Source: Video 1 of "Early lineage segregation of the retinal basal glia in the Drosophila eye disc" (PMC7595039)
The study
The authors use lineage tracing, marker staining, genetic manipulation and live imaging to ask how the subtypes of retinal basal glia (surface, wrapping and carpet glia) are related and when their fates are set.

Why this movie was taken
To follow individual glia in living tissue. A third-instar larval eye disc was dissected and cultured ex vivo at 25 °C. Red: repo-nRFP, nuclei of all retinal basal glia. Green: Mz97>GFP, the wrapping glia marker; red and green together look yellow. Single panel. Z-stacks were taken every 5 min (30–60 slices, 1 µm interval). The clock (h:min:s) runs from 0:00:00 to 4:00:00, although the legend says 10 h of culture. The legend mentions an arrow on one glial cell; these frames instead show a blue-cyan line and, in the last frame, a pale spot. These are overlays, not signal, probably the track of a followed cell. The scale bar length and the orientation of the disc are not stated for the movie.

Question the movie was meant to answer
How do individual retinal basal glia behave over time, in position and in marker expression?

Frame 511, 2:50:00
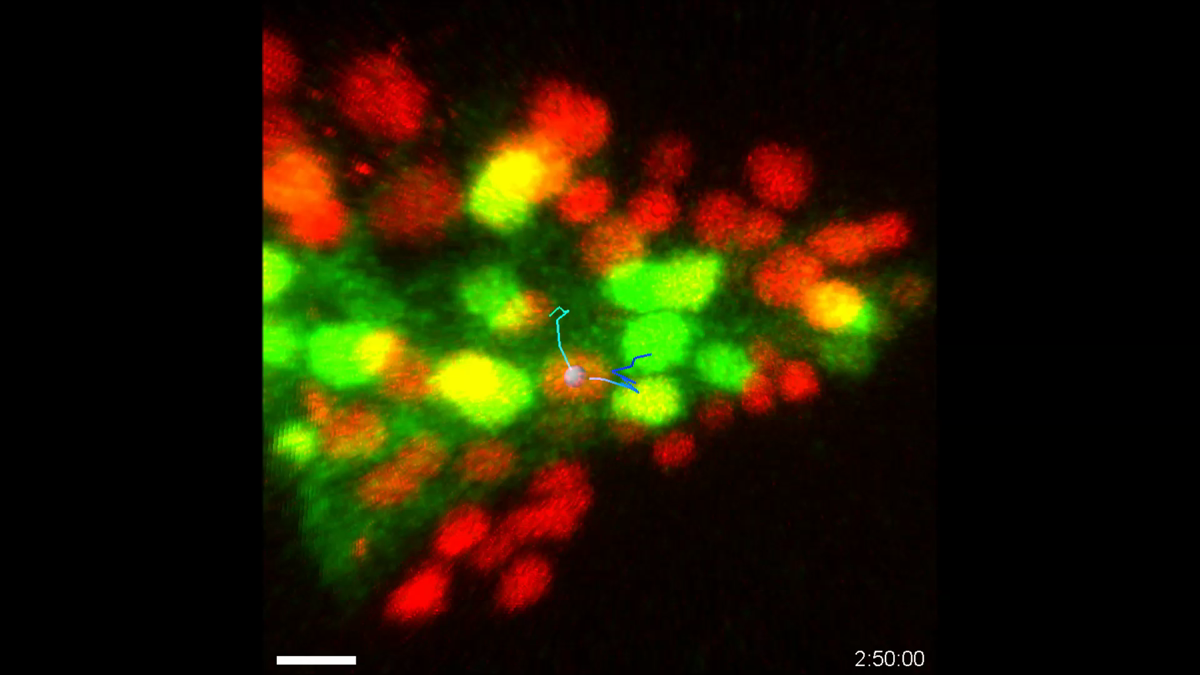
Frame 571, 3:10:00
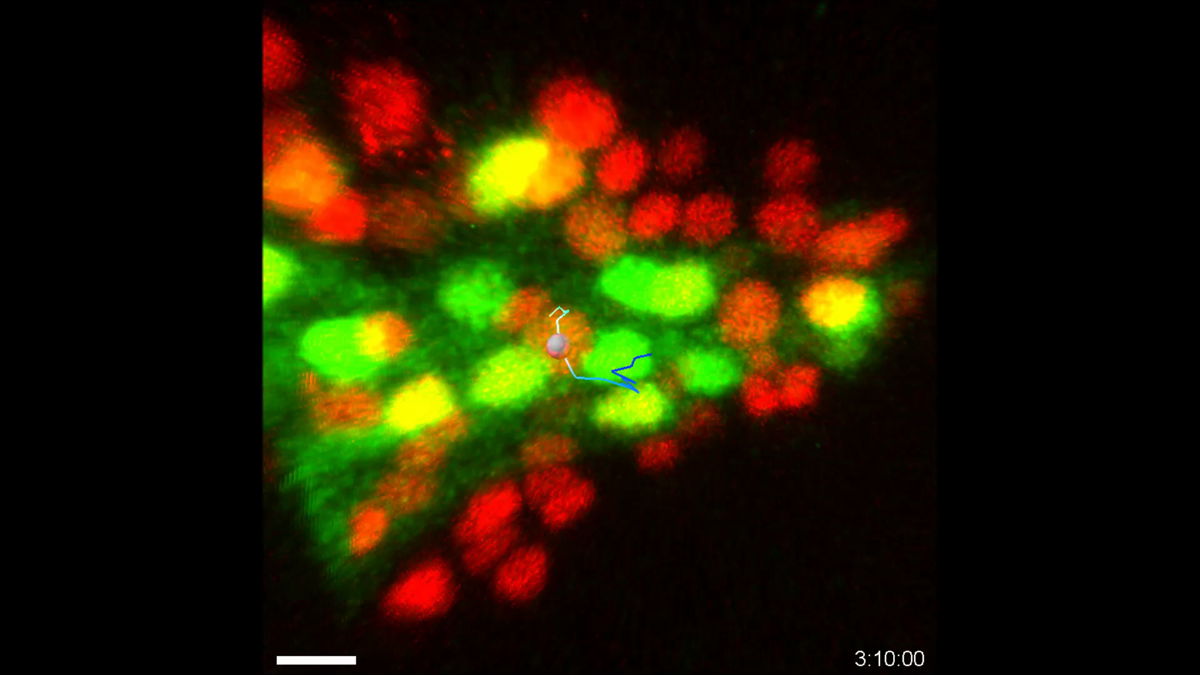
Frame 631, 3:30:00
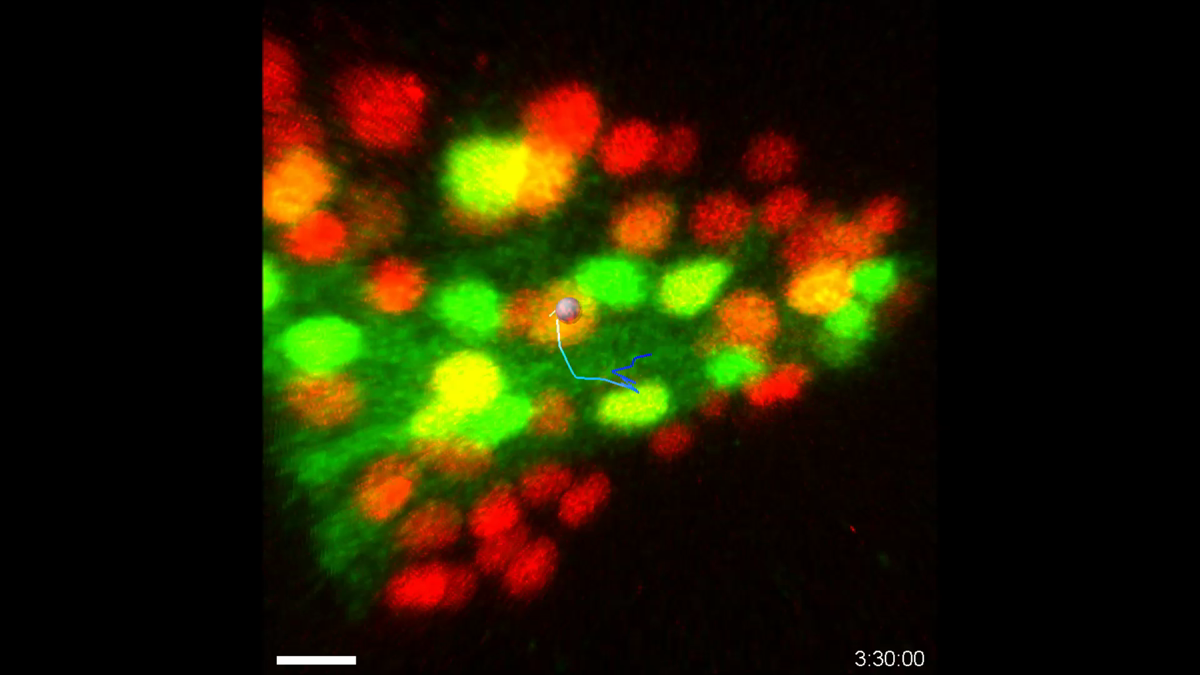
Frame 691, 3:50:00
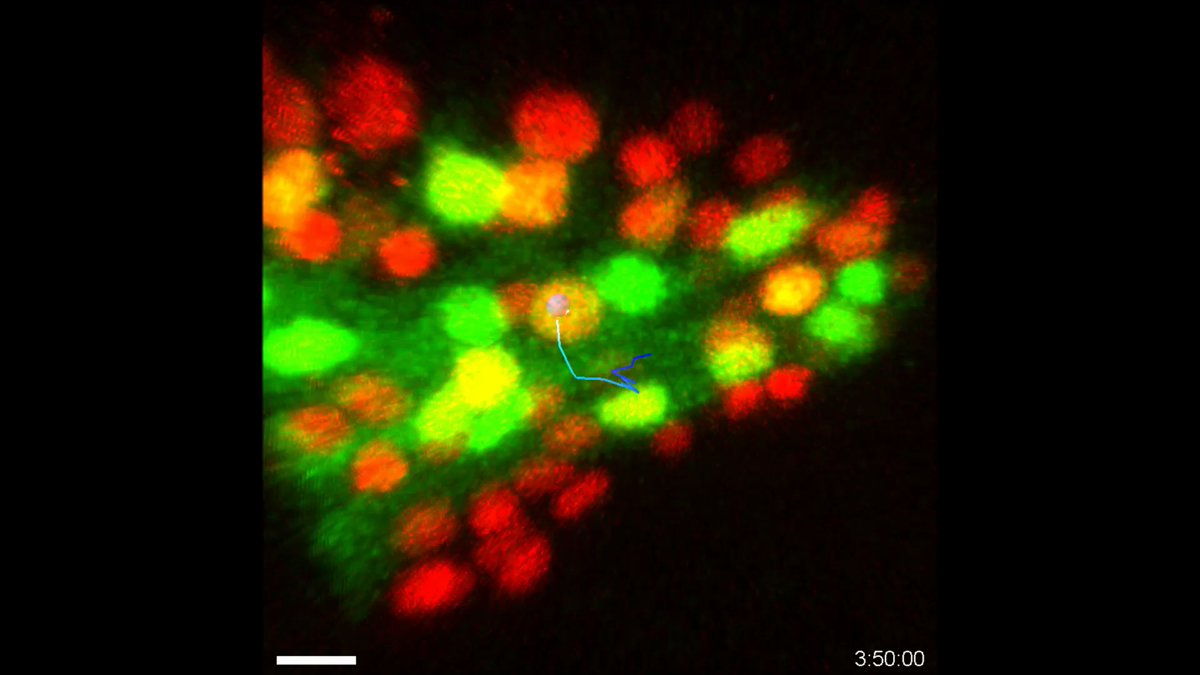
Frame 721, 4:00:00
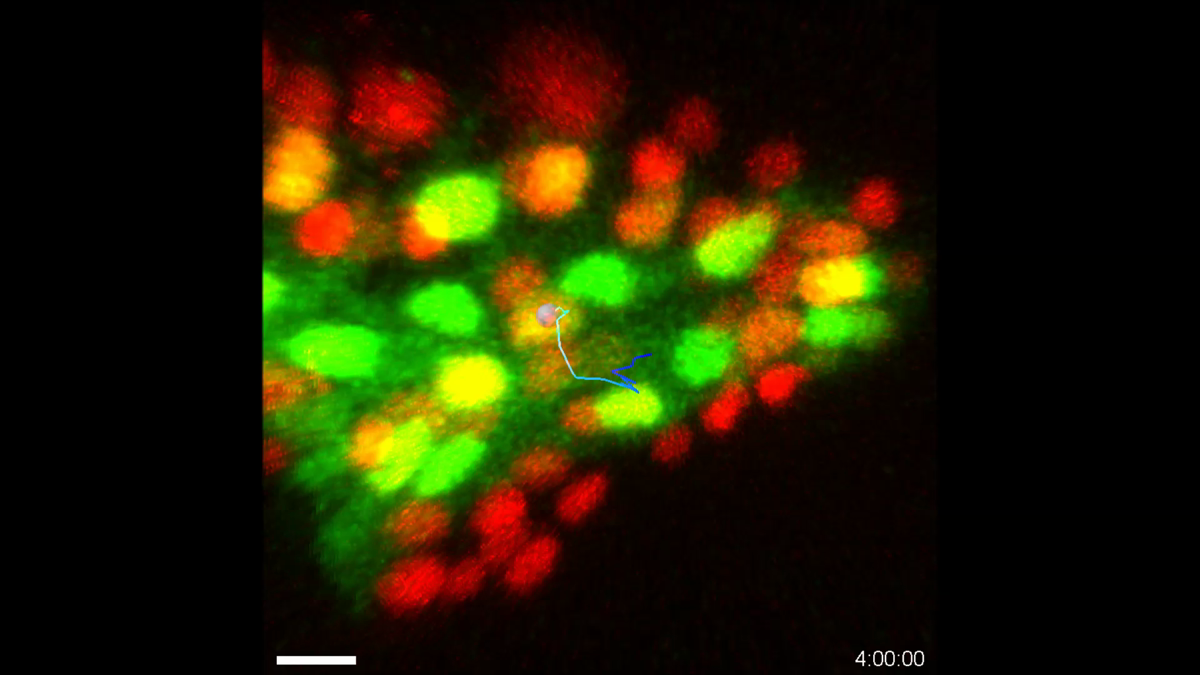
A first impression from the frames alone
The followed glial cell gains Mz97 while a neighbour in the same wrapping-glia haze stays low. Seen: the followed nucleus is Repo-dominated at 2:50, clearly mixed by 3:20 and double-positive at 3:50 to 4:00, with no visible Repo change. The smaller Repo-positive nucleus touching it on the broad-end side stays Repo-dominated from 3:00 to 4:00, although it lies between the followed cell and a strong Mz97 cell. Its apparent Mz97 near 2:20 vanished when it parted from that cell, so it shows what pure overlap looks like. Inference: haze from overlying processes should raise both nuclei, so the followed cell is probably expressing the wrapping reporter itself. The rise begins around its turn toward the upper flank, which could mean it reached an inductive site, perhaps photoreceptor axons. Axons are unlabelled, and the order of turn and onset is only resolved to about ten minutes.

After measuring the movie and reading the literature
Tracked fly glial cell switches on wrapping marker
One followed eye-disc glial nucleus gains the green wrapping-glia marker over about an hour while one touching nucleus does not, but this is the very cell the authors show in their Figure 3 as their example of surface glia becoming wrapping glia.

Not testable here: single z-planes, labelled axons, FGF block in live discs, or a second Mz97 movie. What follows concerns one followed cell and one neighbour in one disc.

Retinal basal glia enter the fly eye disc as surface glia, and some become wrapping glia, which turn on Mz97 and ensheath photoreceptor axons. The first reader noticed that the followed nucleus turns from red to yellow while a touching nucleus stays red, and argued for real reporter expression rather than haze.

The pixels agree, with moderate strength. The movie contains 25 images ten clock minutes apart. With the overlay masked, green in the followed nucleus is within 18 grey levels of local haze until 1:20, rises misleadingly around 1:50 when bright nuclei press against it, and is +11 at 2:20. It reaches +33 at 3:00, +40 to +47 at 3:10-3:30 and about +80 at 3:40-4:00. Red does not fall. A matched null in empty haze has a 95th percentile of +30 but a maximum of +79, so level alone is not decisive. Shape is better evidence: from 3:10 the green has a step at the nuclear edge, absent at 3:00.

The neighbour reads up to +129 while it overlaps a wrapping glia nucleus, then +16 once they part, and +18 to +38 to the end. That is what overlap looks like. An attempt to add more neighbours by automatic tracking gave no clean control. A swap of identity at 3:00-3:10 is unlikely because nearby nuclei are accounted for.

The idea that the cell is induced where it turns is not supported. The clear step follows the turn, but the source figure's lateral view shows the nucleus already orange at 2:50, before it, and GFP needs time to mature (established knowledge). The cause is untested.

Then the paper. Figure 3 is this movie, with an arrow on this nucleus at 1:10, 2:50 and 3:50, separate channels and lateral views. The text calls it surface-to-wrapping glia differentiation, counts 33 such events, and reports 88 over three discs. The authors' earlier live imaging already reported Mz97 glia differentiating in place from Repo-positive cells. FGF as inducer is reported too. The other movie uses a different green marker.

What is left is one neighbour comparison that the passages read do not discuss, beside a stated open question, whether all apical surface glia convert. One pair of unknown depth cannot answer it. The finding is real, and it is the authors' own example.

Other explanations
1) Overlap with another Mz97 cell or its processes, about 0.06. For: overlap fakes yellow in N at 2:10-2:50 and in F at 1:50, haze doubles, and 1 of the 128 matched null discs reaches +79. Against: nuclear-edge step from 3:10, N flat, yellow in the lateral view.
2) Tracking swap at 3:00-3:10, about 0.03. For: about 40 px jump and larger profile. Against: nearby nuclei accounted for and the authors' own arrow on it in Fig. 3.
3) Display scaling or bleaching, below 0.01. Against: F red does not fall, N stays flat.
4) Extra claim that the rise is triggered at the turn to the upper flank, about 0.1. For: the clear nuclear step appears at 3:10, just after the turn. Against: values creep up from 2:20 to 3:00 (within or near the null range), Fig. 3 D' is already orange at 2:50, before the turn, and GFP maturation delays visible signal (established knowledge), so the GAL4 switch most likely preceded the turn. Axons are unlabelled; cause untested.
5) N as a refractory surface glial cell, a later one, or one at another depth: cannot be separated.

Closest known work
PMC7595039 (opened; source): same cell, same movie, same claim; lacks an intensity trace, the neighbour comparison and path analysis. Nearest other paper, PMC5042436 (opened, passages; cited by the source as its own earlier live imaging): Mz97+ cells differentiate in situ from existing Repo+ cells at the anterior front, said to be consistent with axon contact; no neighbour comparison in the passages read. PMC6107658 (opened, passages): WG differentiate from SG in response to FGF, Htl knockdown in glia blocks it, WG nuclei move up and down in the cell. PMC3276192 (not opened, abstract opening only): FGF Branchless regulates retinal basal glia. Left as new: only the measured trace and a single neighbour comparison.

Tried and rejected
First intensity measurement was contaminated by the tracking bead and few usable pixels; redone with a wider bead mask and medians and again excluding pixels near saturated green. The first null (max +36) was not matched to the median measure; the matched one reaches +79 and weakens the level argument, so weight moved to the nuclear-edge step and Fig. 3. The early rise at 1:30-2:10 was rejected as overlap because it fell back at 2:20. Automatic counts of nuclei with green/red >0.75 at five times (8, 4, 8, 8, 9) show little net gain, which does not reproduce the authors' rise in WG number; but this is 4 h, a crop and a ratio that misses very dim-red green nuclei, so it neither supports nor refutes it. Automatic tracking for more neighbours gave no clean in-haze control. Fig. 3 lateral views could not be quantified (figure not in the sandbox).

